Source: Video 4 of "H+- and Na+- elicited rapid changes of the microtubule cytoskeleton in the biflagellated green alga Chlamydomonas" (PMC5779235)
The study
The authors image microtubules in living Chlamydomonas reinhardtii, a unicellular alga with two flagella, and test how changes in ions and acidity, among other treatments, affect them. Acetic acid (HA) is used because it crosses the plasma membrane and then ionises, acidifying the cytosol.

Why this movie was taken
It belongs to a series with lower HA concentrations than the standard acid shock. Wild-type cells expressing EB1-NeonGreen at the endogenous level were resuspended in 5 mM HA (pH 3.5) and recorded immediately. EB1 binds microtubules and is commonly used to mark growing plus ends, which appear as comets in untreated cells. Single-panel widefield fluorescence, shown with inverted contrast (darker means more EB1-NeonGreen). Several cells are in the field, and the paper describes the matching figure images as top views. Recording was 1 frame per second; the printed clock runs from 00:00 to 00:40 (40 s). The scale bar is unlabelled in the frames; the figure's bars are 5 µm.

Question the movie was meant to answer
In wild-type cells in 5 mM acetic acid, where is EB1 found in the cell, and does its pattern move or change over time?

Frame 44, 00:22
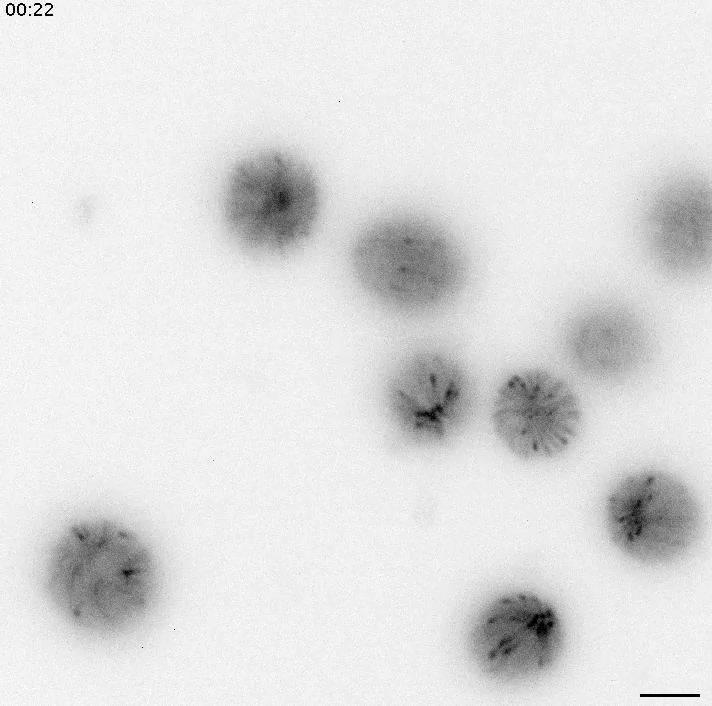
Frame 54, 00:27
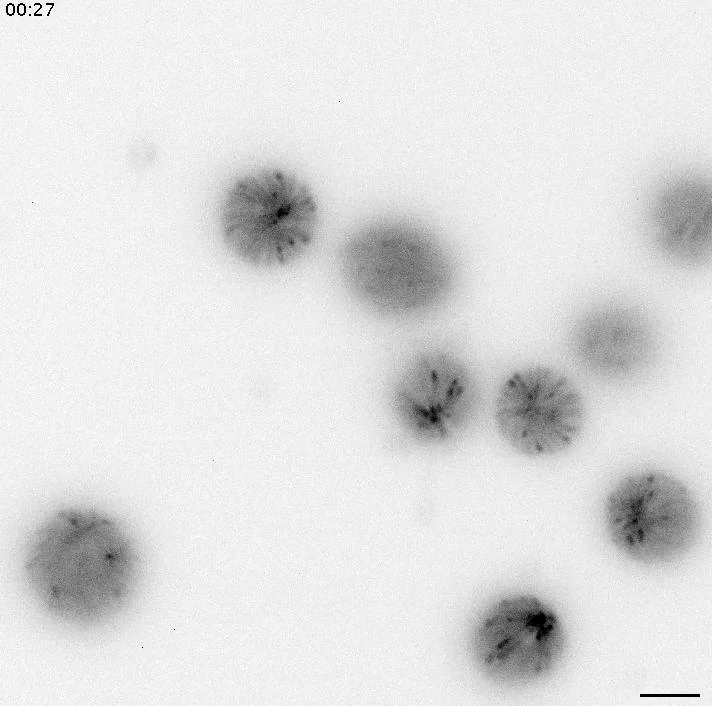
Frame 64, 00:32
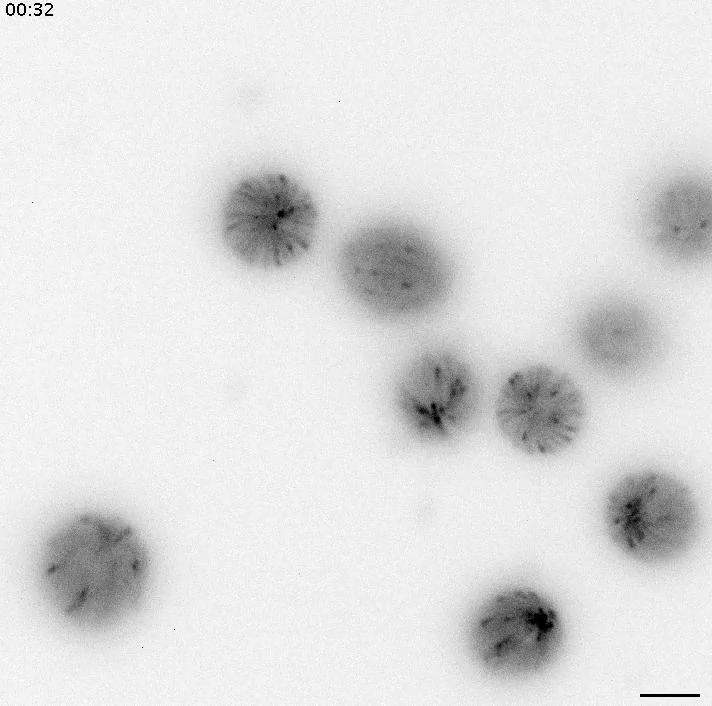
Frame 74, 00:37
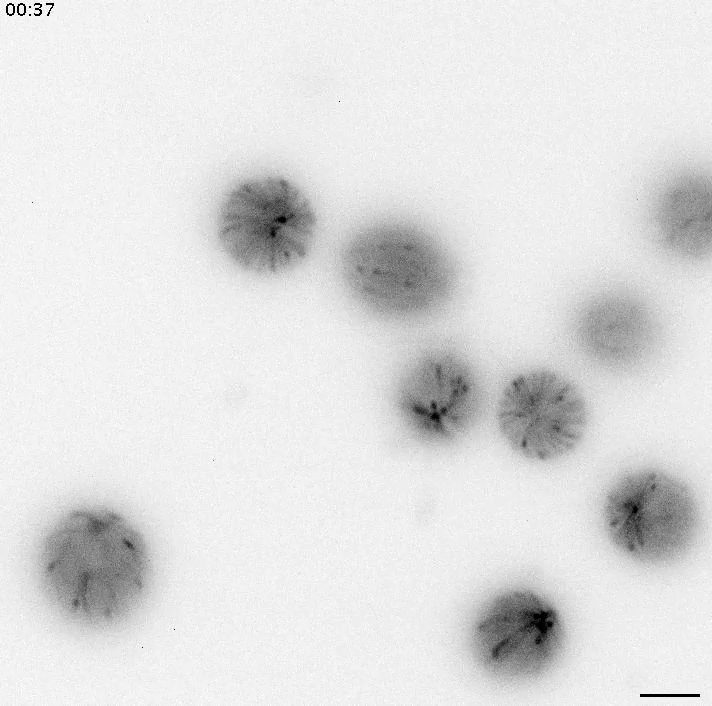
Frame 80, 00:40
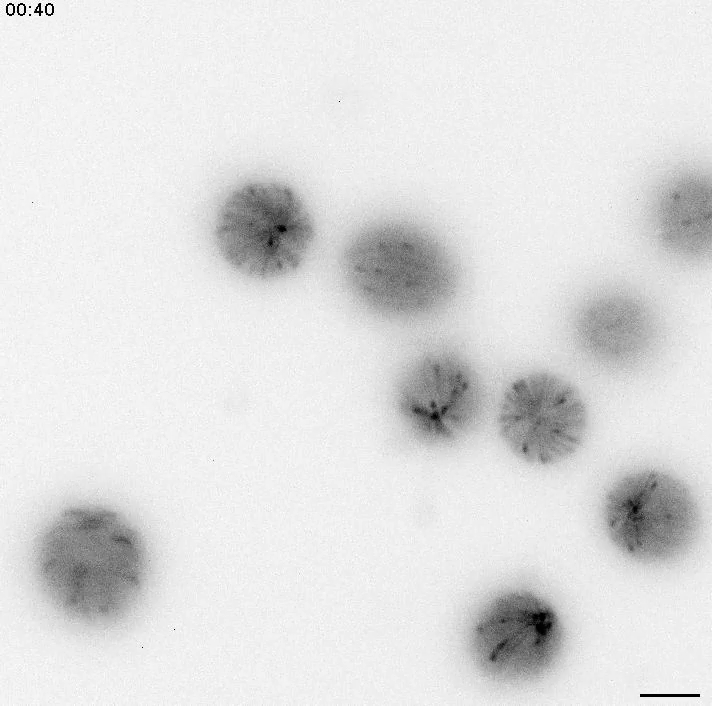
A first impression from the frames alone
Several EB1 spots in one cell seem to stall together while keeping their EB1. Seen: from 0 to about 25 s the faint spots all move along the long axis in one direction, at unequal rates, so their spacing changes. The cell then shifts and blurs at 27 s. From 28 to 40 s at least four spots (two near one end, two toward the other side) keep almost the same positions and mutual spacing for about 12 s. Known: EB1 normally leaves an end within seconds of growth stopping, so persistent but motionless spots are not ordinary catastrophe. Inference: acid entry may have reached a level in this cell that freezes ends or makes EB1 bind more stably, while other cells continue. Mechanical disturbance at 27 s is another possible trigger. A slow drift of the cell opposite to growth could hide some advance, but independent ends hidden by drift should still change their spacing. The summary mentions paused ends. The constant spacing and retained EB1 make a cell-wide, switch-like arrest worth testing.

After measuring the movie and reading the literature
Apparent EB1 stall is largely cell drift
In one acid-treated algal cell the growing microtubule tips seem to stop together after the cell is jolted, but the cell was drifting the other way, and once that drift is subtracted all six tracked tips were still advancing, at unequal speeds and about half the rate just before the jolt.

The claim is that in one side-on cell in 5 mM acetic acid, several EB1 spots stop together after a jolt at 27 s, keeping EB1 and mutual spacing: a cell-wide switch that freezes microtubule ends.

One test cannot be run: no surface landmark is visible in this blurred cell, so growth cannot be fully separated from rolling. The test that can be run, correction for the cell outline, goes against the claim.

The raw impression is real. Six spots travel along the cell until 26 s and reappear as the same constellation at 28 s, so they are very probably the same ends. From 28 to 40 s four of six are nearly still in the image, one creeps backward and one (F) advances. Five of six largely keep their brightness.

But the outline slides 4–5 px back, opposite to growth. Relative to it, six of six spots advance at all seven segmentation thresholds, at 0.21–0.82 px/s, or 1.0–4.1 µm/min, with intervals excluding zero for tracking error. The spacing argument also fails. The SD of 12 s displacements between spots is 2.2 px just before the jolt and 2.3 px after; the larger early changes had faded before it. F still closes on P at 0.57 px/s. This meets the reader's own refutation test, unequal advance after outline correction, though not at the same speed as before.

Against my reading, a slowing survives. Mean advance falls from 8.0 to 4.5 px per 12 s, and is lower after the jolt at every threshold. Drift therefore explains the standstill, not all of the slowing. Yet 0–12 s averaged 5.5 px with wide scatter, and during the jolt spots moved 5–9 px further than the outline, which suggests pitching; pitching back would hide growth. That is inference; texture gave no clear return roll. Three other cells, drift-corrected, show no common slowing: pooled medians 0.39, 0.29 and 0.49 px/s in successive windows, though one (BR) declines slightly. What causes any slowing (acid, light or mechanics) is untested.

The source paper calls the 5 mM pattern dynamic, with microtubules shrinking or growing with a comet. It mentions paused growth, shows mostly frozen EB1-coated arrays in tub2 cells in 10 mM acid, and plots whole-cell stopping in wild type after acid bath and sodium wash. Related stalls are thus published; only the abrupt version here would be new. KIF21B pausing is a distant relative, and searches found nothing closer.

Verdict: an apparent arrest, largely cell drift, with an unproven partial slowdown in one cell. Low interest.

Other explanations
1. Real modest slowing of this cell, ends still growing (about 15% as the main explanation; may coexist with drift). For: mean advance about halves at all thresholds. Against: it coincides with the jolt, is confounded by pitch, and 0–12 s was nearly as slow (5.5 px, SEM 2.8). Three other cells with drift correction show no common slowing: pooled median 0.39 (n=29), 0.29 (n=33), 0.49 px/s (n=24) in the three windows. BR alone does decline slightly (0.40, 0.37, 0.30).
2. Switch-like arrest with EB1 locked on ends (about 3%). For: 4 of 6 spots nearly still in the image; slow ends with EB1 exist elsewhere, 7 of 24 tracks in other cells below 0.25 px/s at 28–40 s (but 8 of 29 at 0–12 s and 13 of 33 at 13–26 s, and foreshortened). Against: 6 of 6 advance relative to the outline; F moves in either frame. Needs a roll that mimics growth, and even that cannot explain F closing on P.
3. Different ends after a roll (about 2% as the main explanation; about 5% that it happened). Against: near-common shift of 6 of 6 spots.
4. Light or compression response: unlikely; it removes comets (Figure 1f2).
5. Noise or repeated frames: spots are far above noise and duplication is uniform and removed.

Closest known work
PMC5779235 (opened; source paper) is nearest. Same: EB1-NeonGreen; whole-cell stopping of EB1-decorated MTs (WT after HA bath and Na+ wash, Figure 4) and a mostly frozen EB1-coated array in acid (tub2, 10 mM HA, Figures 3b and 5). Differs: long coated fibres rather than compact end spots, gradual over minutes or seen only once established, stronger acid, mutant or Na+. Left as new: only an abrupt stall of compact ends in WT at 5 mM, which the measurements do not support.
PMC5383399 (opened at passages): KIF21B accumulates at and pauses plus ends in mammalian cells and in vitro; no acid, no cell-wide switch.
PMC2761489, PMC4791250, PMC3672205 (search summaries only, not opened): EB1 nucleotide-state recognition, ATIP3 limiting EB1 turnover, vinflunine driving EB1 along MTs. Searches returned no other acid-induced EB1-retaining stall.

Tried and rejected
Automatic segmentation of other cells merged neighbours (impossible 5 px/s speeds); discarded. The uncorrected fixed-disc speeds suggested cell R sped up to 0.93 px/s; with drift correction it is 0.49, so I withdraw that number. A check still mixes foreshortened top views and tracked tips cannot be matched across windows. Texture as a roll detector is weak. Early F positions (before about 8 s, low contrast) are unreliable and account for the one backward value at 0–12 s, also inflating the early spread. Video 1 tracks include fixed label pixels; the rest run about 0.1–1.1 px/s, the slowest near the apical cluster.

